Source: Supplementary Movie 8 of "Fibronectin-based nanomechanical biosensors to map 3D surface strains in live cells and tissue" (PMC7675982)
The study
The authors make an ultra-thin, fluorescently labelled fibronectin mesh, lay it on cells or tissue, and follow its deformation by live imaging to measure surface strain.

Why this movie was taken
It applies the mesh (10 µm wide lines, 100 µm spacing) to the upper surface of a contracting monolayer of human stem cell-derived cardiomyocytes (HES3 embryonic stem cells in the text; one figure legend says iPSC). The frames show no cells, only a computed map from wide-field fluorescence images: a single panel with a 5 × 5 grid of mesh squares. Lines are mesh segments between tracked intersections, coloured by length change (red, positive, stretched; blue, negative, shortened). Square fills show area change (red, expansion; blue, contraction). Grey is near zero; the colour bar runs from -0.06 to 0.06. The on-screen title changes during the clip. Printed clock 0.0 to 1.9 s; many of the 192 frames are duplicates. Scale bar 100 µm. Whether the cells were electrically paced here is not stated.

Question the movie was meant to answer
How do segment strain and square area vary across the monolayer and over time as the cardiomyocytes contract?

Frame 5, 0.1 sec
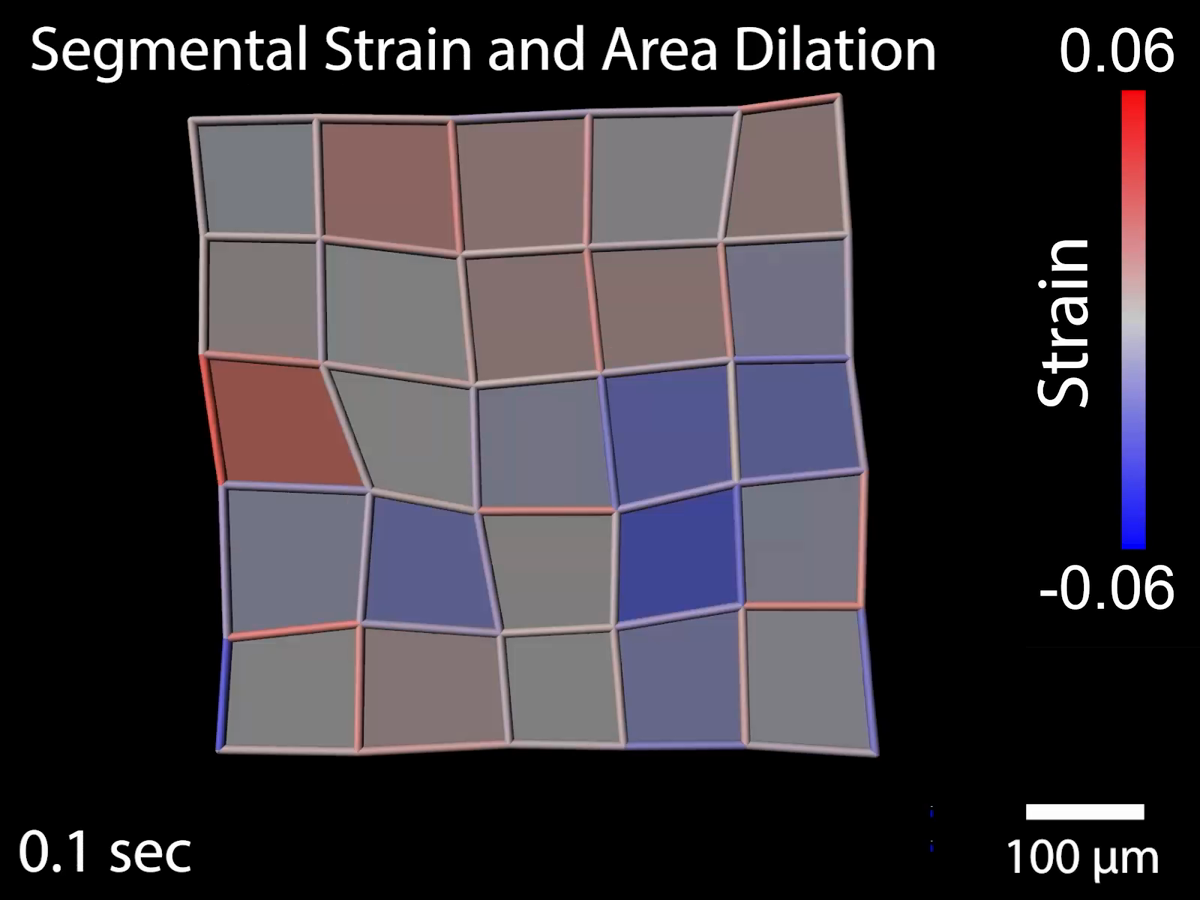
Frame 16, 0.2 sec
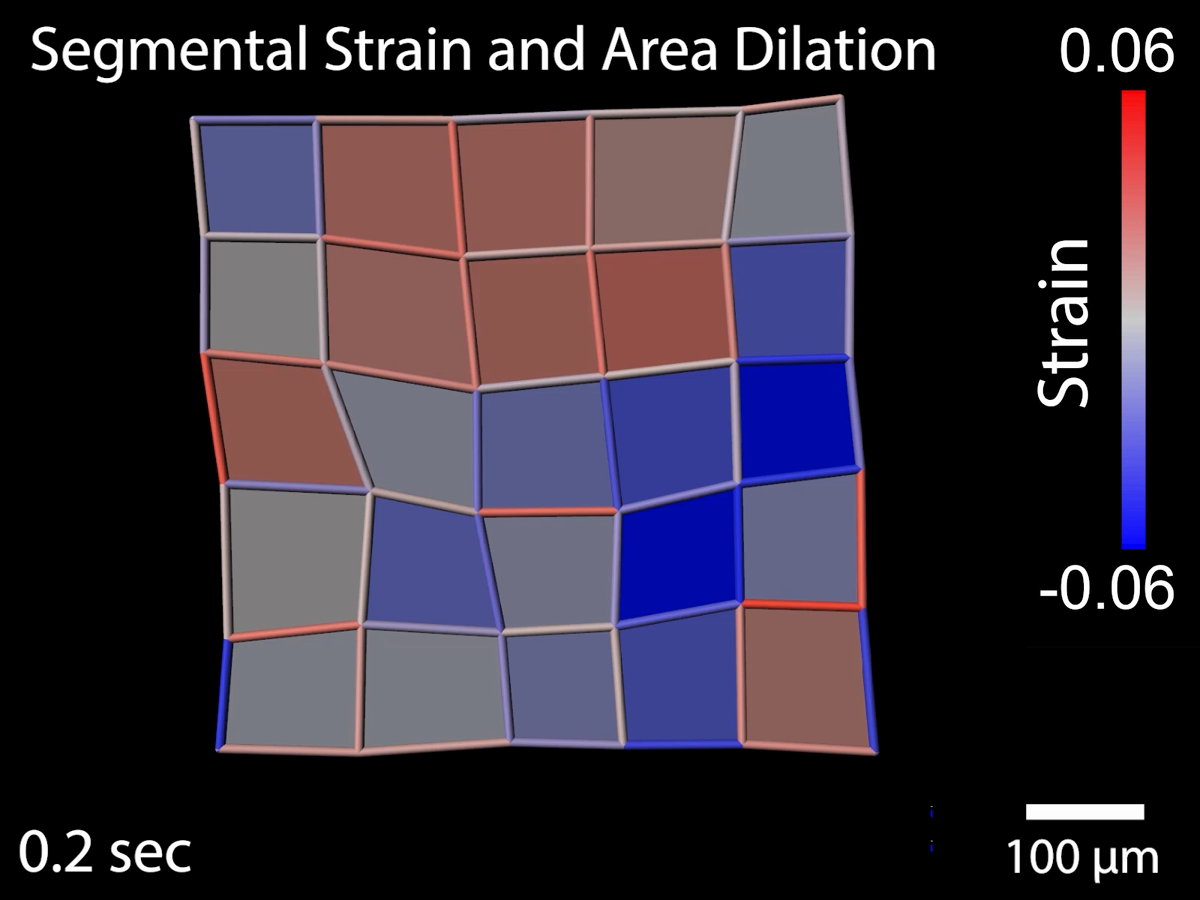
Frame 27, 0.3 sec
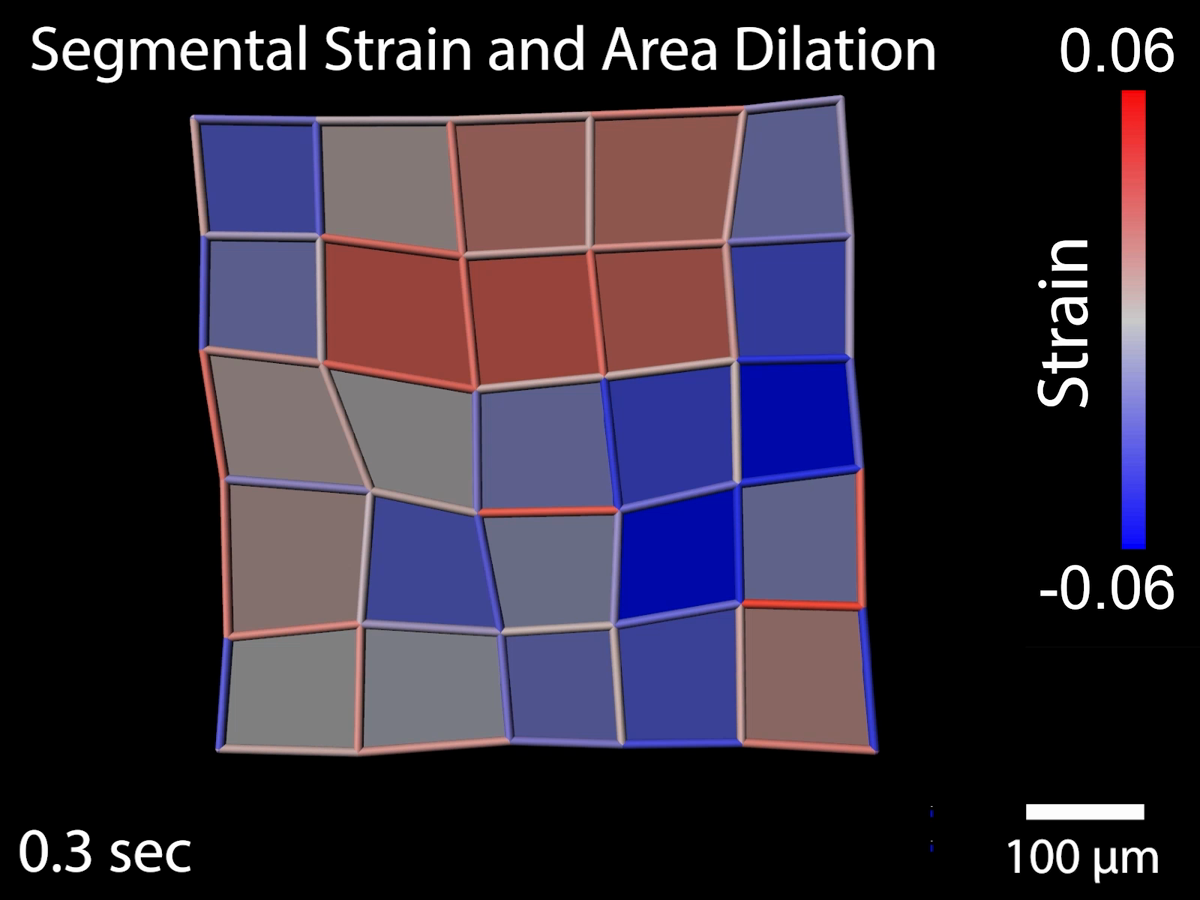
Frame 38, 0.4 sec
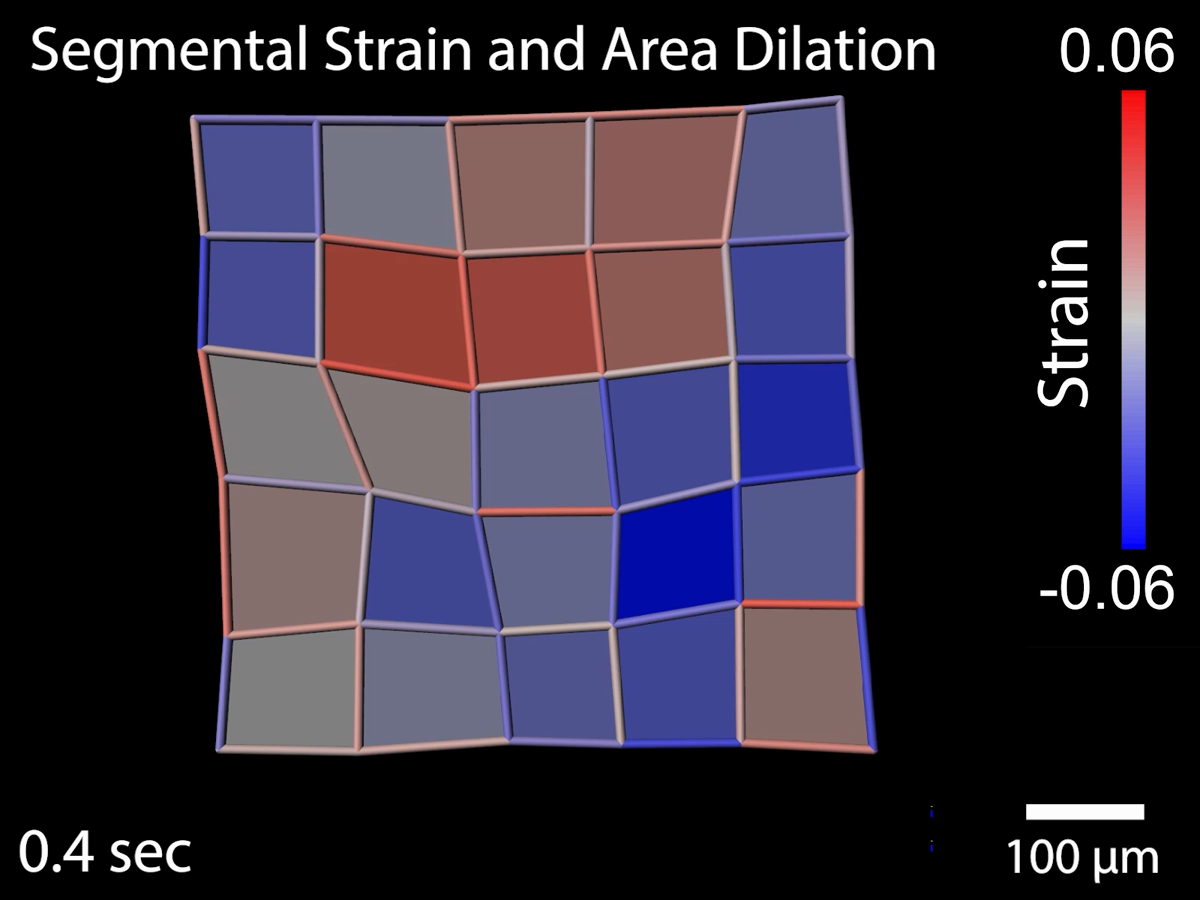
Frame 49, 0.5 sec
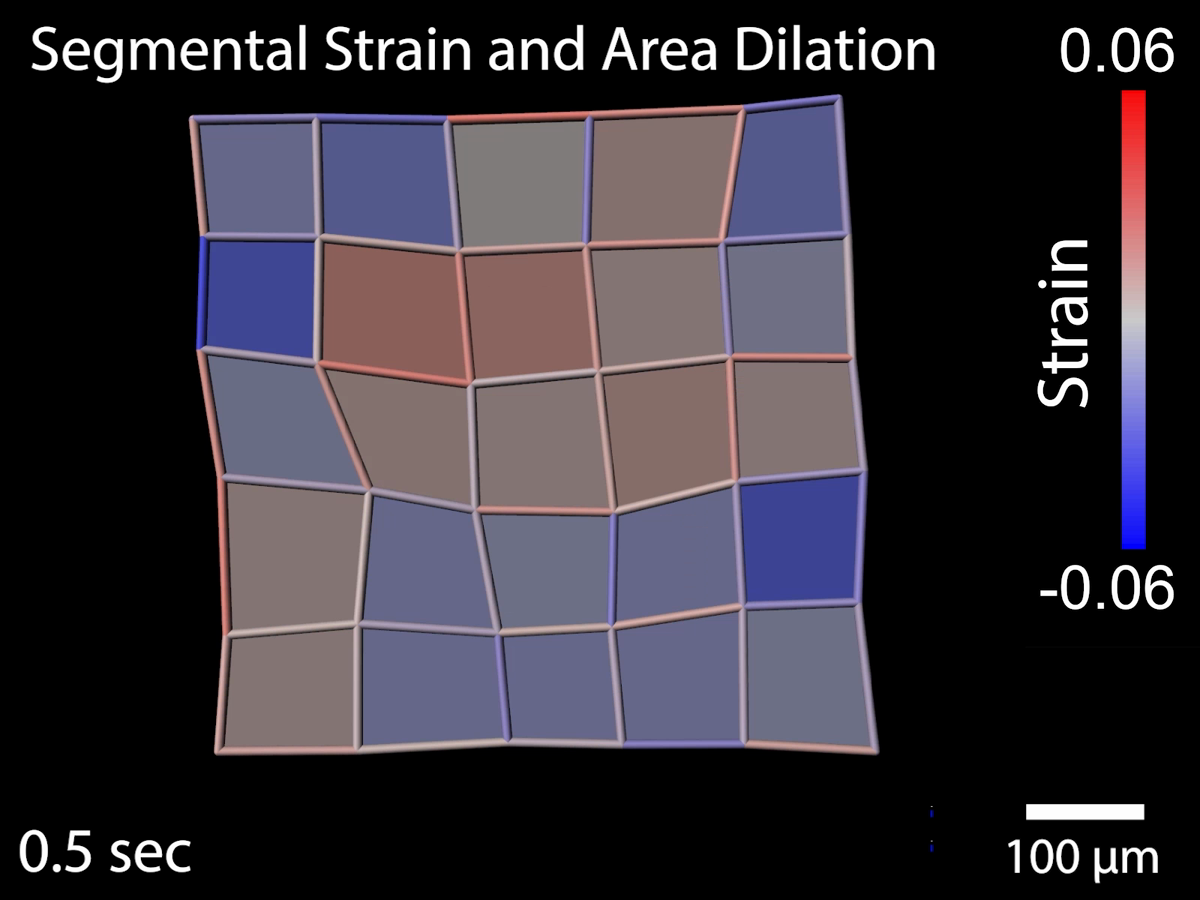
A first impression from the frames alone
A second late-shrinking corner lies close to the early cluster, so lateness is not simply distance from it. This corner starts each beat near zero or slightly expanded, at 0.1, 0.8 and 1.5 s. It then shrinks gradually and is most shrunken, at about -1.5 to -2%, only when the cluster releases (0.5, 1.2, 1.8 s). The edge square between it and the strong edge contractor has already shrunk early and is recovering by then. The notes place late tissue at the far corner only. A slow ramp at both ends of the same outer row suggests that the whole row, or tissue just beyond it, contracts late. That fits a curved activation path or a different cell population along this margin better than a straight wave from the cluster. The amplitude is small, but the course repeats in three beats.

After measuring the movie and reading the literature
Late-shrinking corner is real, probably not late-activated
In one sheet of beating stem cell-derived heart cells, one corner square of the strain map shrinks about 70 to 100 thousandths of a second after the square below it although calcium rises in both within a few thousandths of a second, so the lag is probably mechanical; the mechanical cause itself was not tested.

Two limits come first. The mechanical cause proposed here was not tested: there is no force measurement and no model. And calcium and mesh in Movie 4 slide in phase by more than 100 ms, so they were probably not recorded together; comparing them assumes that the wave took the same path in both.

The observation holds. The upper-right corner starts each of 3 of 3 beats neutral or slightly expanded or shrunken and is still at or near its most shrunken when the neighbouring cluster has released. It is a plateau from about 0.3 s, however, not a shrinkage that appears only at release. Tracking the raw mesh of the same recording reproduced the corner (r=0.94), though a few weak squares elsewhere matched poorly. Over about 14 folded beats the corner reaches half shrinkage 69±4 ms after the square below and 94±3 ms after square 4,4, and releases 98 and 129 ms later. It is not special: 4,5, touching the cluster, is as late.

The proposed cause is only partly supported. A calcium wave does cross the field from lower right to upper left, at about 5 mm/s, and can explain up to 46 of the 94 ms behind 4,4. It also fully explains why square 2,1 lags the corner. But the corner is the earliest of five squares in its row, three of the five expand, and calcium in the square below is simultaneous (-1±3 ms). Of 13 neighbouring pairs of shrinking squares with calcium within 10 ms, 9 differ in shrinkage onset by 67-161 ms; 4 agree within 20 ms.

Geometrically, the late dip arises because the lower-right intersection enlarges the corner early and recovers first, while the left intersections shrink it and fade later. That neighbours do the pulling is inference. Delayed, multiphasic local motion despite uniform electrical signals is already reported for such monolayers on rigid surfaces (PMC9299844), and contraction order can depart from electrical order (PMC7511828).

The corner's left mesh line is torn but drawn whole. Every alternative point keeps a late dip, of 1 to 2%, so the lateness is firmer than the amplitude. Part of the square has no clear calcium, so a patch of other cells may contribute.

The paper plots this square in Fig. 4i yet says all areas contract in synchrony. What remains new is small: an unremarked lag in one square of one field of one culture. Fast simultaneous imaging of both channels, or the same cells on a soft gel, would decide the cause.

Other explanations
1. Late or curved activation along the outer row (about 15% as main cause). FOR: a calcium wave crosses from lower right to upper left, about 5 mm/s by plane fit; row 1 is later than rows 3-5 on the right; it can supply up to 46 ms of the lag behind 4,4, and it matches the 2,1 delay; the two channels were probably not simultaneous, so a different path during the mesh recording is not excluded. AGAINST: in calcium the corner is the earliest of 5 squares in row 1 (+8; then +22, +25, +65, +72 ms leftward); 2,5 is simultaneous; 3 of 5 squares of the row expand, so the whole row does not contract late; cells above (+15 ms) and right (+12 ms) are near the corner's own time.

2. Different cell population (about 12%, may combine with the favoured reading). FOR: a dark patch without calcium fills part of the square. AGAINST: calcium decay is not prolonged compared with 2,5. Cell identity is untested.

3. Torn mesh or single node (about 8% for lateness; affects amplitude for certain). The left vertical line ends free near x=840, y=155, yet the map draws it joined. Freezing the upper-right node leaves r=0.98. Freezing the upper-left node lowers r to 0.70 and removes the early plateau, leaving -1.1% at 0.5 s. Three other upper-left points: two give r=0.97 and the free end r=0.66, with -1.6, -2.2 and -1.1% at 0.5 s. So a late dip is present with every choice, but its size is 1 to 2%. The right edge, with no torn end, shortens to -1.9% at 0.4 s and -1.7% at 0.5 s.

4. Display, drift or noise: rejected by retracking and folding over about 14 beats.

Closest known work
Nearest: PMC9299844 (opened by passages, not in full). hiPSC cardiomyocyte monolayers on rigid glass or plastic show multiphasic contractions despite identical action potentials; a model with uneven calcium amplitude, cells stretching neighbours, gives delayed transients. Same: local mechanical delay without electrical delay. Differs: movement analysis, no surface mesh, no per-square area.

PMC7511828 (opened by passages). In hiPSC sheets the start of contraction need not follow the order of excitation, and passive stretch is suggested for the centre. Same: mechanical and electrical order part. Differs: motion vectors and field potentials.

PMC7675982 (source; opened): plots the trace and calls the field synchronous.

PMC5754453 (search result only): simultaneous calcium and motion.

Left as new: only the measured local case, surface-area lags between neighbouring 100 µm squares with matched calcium, in one field. The principle is known.

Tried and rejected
Common period for calcium and mesh (0.6655 s): rejected, since periods are 0.670 and 0.660 s; absolute calcium-to-strain delays dropped. Calcium as predictor of shrinkage time: no correlation in 15 squares, a weak test because central calcium times are scattered. Single-node origin: no node alone reproduces the trace (r 0.84, 0.65, -0.39, 0.67), although the upper-left node alone comes close at 0.84. Other upper-left points: late dip stays, amplitude changes. Movie 6: fit too poor. Not run: elastic model, single-beat scoring, soft-substrate or simultaneous-channel comparison (no data for the last two). Calcium boxes were fixed, so motion can leak in. Bootstrap errors describe beats in one recording, not cultures.

